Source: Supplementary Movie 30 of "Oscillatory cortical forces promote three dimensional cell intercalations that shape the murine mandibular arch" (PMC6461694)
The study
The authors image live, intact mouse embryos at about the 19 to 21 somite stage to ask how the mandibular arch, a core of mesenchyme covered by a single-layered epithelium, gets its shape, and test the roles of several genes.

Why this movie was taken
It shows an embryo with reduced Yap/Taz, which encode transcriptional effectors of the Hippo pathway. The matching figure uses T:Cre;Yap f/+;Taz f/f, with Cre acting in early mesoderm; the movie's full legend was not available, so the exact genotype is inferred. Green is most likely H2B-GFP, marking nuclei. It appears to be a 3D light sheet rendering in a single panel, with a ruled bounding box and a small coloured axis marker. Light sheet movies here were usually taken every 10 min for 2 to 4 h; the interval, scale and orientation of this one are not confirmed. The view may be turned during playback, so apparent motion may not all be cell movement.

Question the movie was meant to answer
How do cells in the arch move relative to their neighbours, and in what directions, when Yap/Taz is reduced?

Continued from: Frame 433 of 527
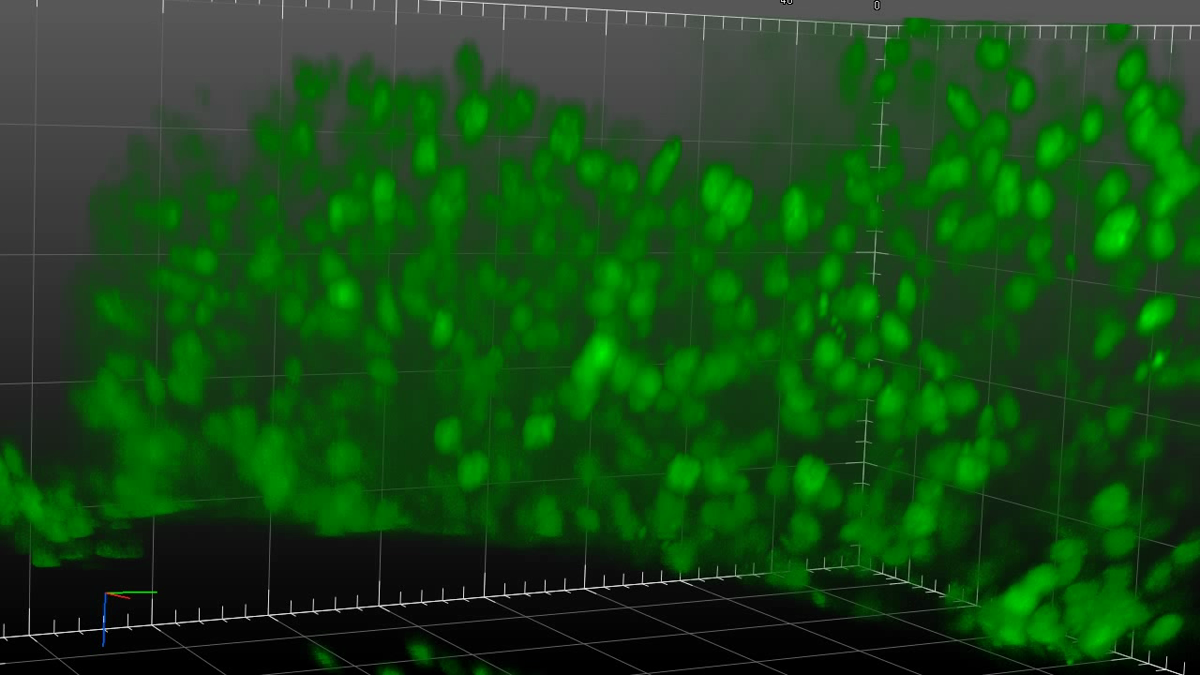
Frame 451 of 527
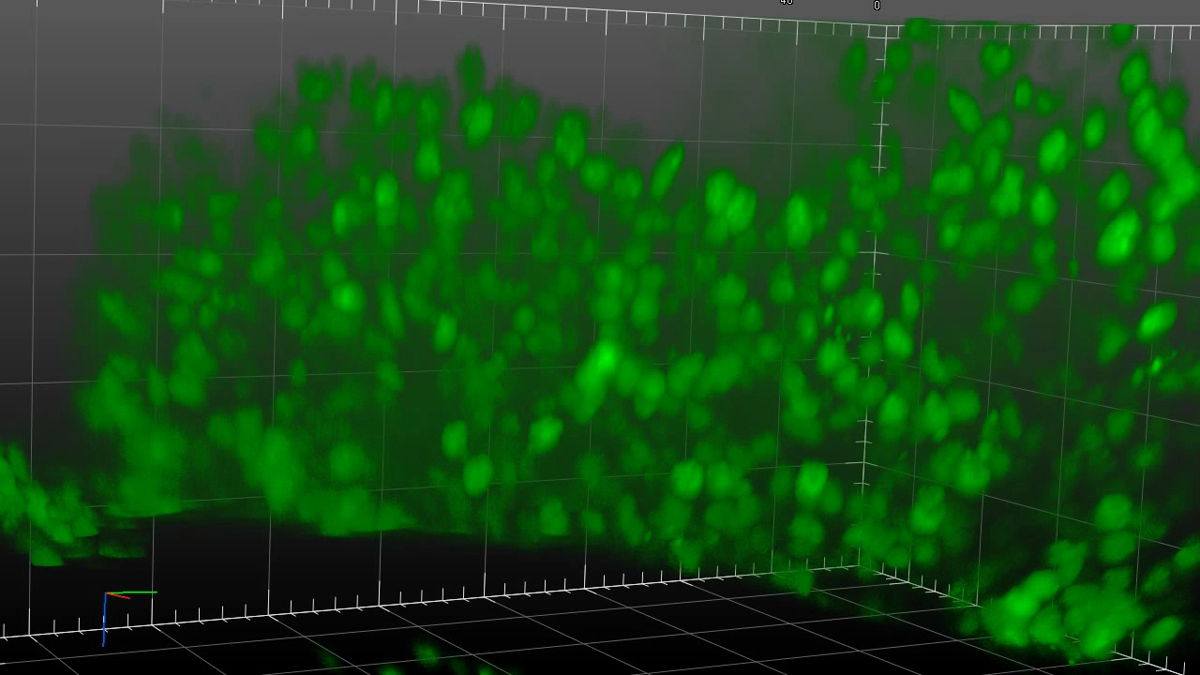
The mesenchyme holds still until the end of the interval, then takes one small step, now almost as a single block. Cells at the far side, in the centre and in the dense upper group all shift the same way, in the direction the far cells have moved throughout, and all settle a little. The brightest central nucleus travels slightly further, with its neighbours. Earlier, the dense group stayed put or edged back while the far cells approached; now that it moves along with them, convergence has nearly stopped. A shift shared by the whole field, with the bounding box still, favours drift of the embryo over steady compaction, although the larger central shift leaves room for some local deformation. Directed intercalation is still absent.

Within the dense upper group, one bright oval nucleus gives way to two smaller profiles of similar size, side by side. This could be a cell completing division, but no condensed stage preceded it in the volumes shown, and a neighbour changing depth could look similar.

The scattered chromatin persists with a dimmer upper piece, and the older bright spot loosens into several pieces. Neither forms daughters, still consistent with apoptotic debris.

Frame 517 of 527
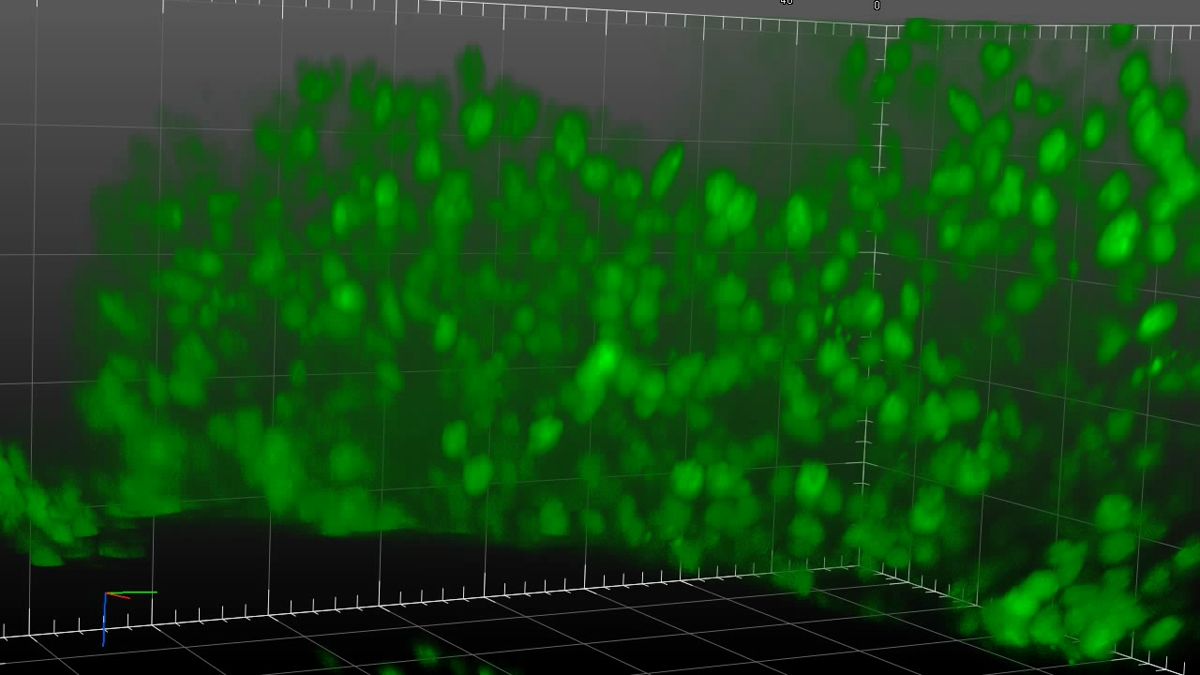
The mesenchyme shows no further change: the brightest central nucleus, the column beneath it, the rounder cells alongside and the lower tissue edge all keep their positions, tilts and neighbours. Such exact repetition over 66 frames, the longest hold yet, most likely means the last recorded volume is frozen on screen as the movie nears its end, so it does not show that the cells have stopped moving.

Whether the near-uniform shift of the latest step would have continued therefore cannot be tested. The two profiles within the dense group also remain unresolved as daughters or overlapping neighbours, and the chromatin pieces gain no new support as apoptotic debris.

Seventeen volumes were shown, about 2 h 40 min at the usual but unconfirmed interval. Across them cells mostly moved with their neighbours, with small local adjustments and no clear directed intercalation. That would be compatible with Yap/Taz helping to order cell movement, but showing it would need drift-corrected tracks and a matched control embryo.

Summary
The mandibular arch is a mesenchymal core wrapped in epithelium, and its shape depends partly on division and on how cells exchange neighbours. Yap/Taz-dependent transcription, through TEAD factors, links mechanical signals to cytoskeletal, adhesion and growth genes in other systems.

The movie shows 17 recorded volumes, each held on screen, so about 2 h 40 min at the usual but unconfirmed 10 min interval. From frames 1 to 251, the mesenchyme moved in steps that grew smaller. Cells far from the dense upper group moved most toward it, nearly two nuclear lengths over the whole movie; central cells moved less, and many cells in that group edged back. Frames 123–177 added unequal sliding of upper and lower cells, and nuclei already stacked beneath the brightest one lined up as a slender column. From about frame 301, upper and central cells also settled. By frames 351–433 the centre moved as far as the far side, and by frame 451 the dense group moved with them in the same direction, so convergence had nearly stopped. This slowing, graded shift suggests embryo drift or tilt. Frames 451–517 were still. Neighbours were mostly kept throughout, and at least two sites carried fragmented chromatin.

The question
Partly. Most cells moved with their neighbours, and the far side and the dense group converged early on (frames 1, 123, 251). Of about 400 adjacent pairs of nuclei followed to the end, nearly nine in ten were still adjacent in this view; the rest may have swapped or only overlapped at different depths. Relative movement was small and local: two nuclei departed from the flow by frame 147, a column lined up by frame 177, a row of round nuclei closed and reopened between frames 351 and 377, and a faint nucleus gradually left one neighbour and came to overlap a bright one below the column. I saw no unambiguous neighbour exchange and no sustained direction of intercalation. Embryo drift or tilt and unknown orientation prevent assigning directions to anatomical axes. A wild-type arch in the same study (Supplementary Movie 12) shows a similar graded contraction in view that slows over 2 h, so the shared convergence here is not evidence of a Yap/Taz effect. Drift-corrected three-dimensional tracks in matched embryos are needed.

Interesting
1. Chromatin fragments persisted at two sites, one beside the dense group (frames 227–517) and one in the sparse region below it (76–517), without forming daughters; small specks near the lower edge from about frame 337 may be a third. They could be apoptotic cells awaiting clearance. Deleting Yap and Taz in neural crest raises apoptosis and lowers proliferation in crest-derived mandibular arch (PMC8298320), but here the loss probably falls in mesoderm. Moderately sure of death, unsure of cause. Test with cleaved caspase-3, a Cre lineage reporter and littermate controls.

2. Spacing between nuclei shrank unevenly in this view (frames 1 and 517). Far-side cells kept their spacing within about 3% along both axes while sliding as a group; central cells drew together by about 18% across the axis toward the dense group but only 7% along it, without their nuclei looking smaller. This could be one-axis tissue narrowing, or the embryo tilting; simple recession in depth fits the centre poorly. Low confidence. Test with strain maps after rigid registration.

3. I found no convincing mitosis; a nucleus in the dense upper group replaced by two smaller ones at frame 451 was the best candidate. Division may be infrequent, or missed through sampling and blur. Low confidence. Test with phospho-histone H3 and EdU, comparing recombined and unrecombined cells with controls.

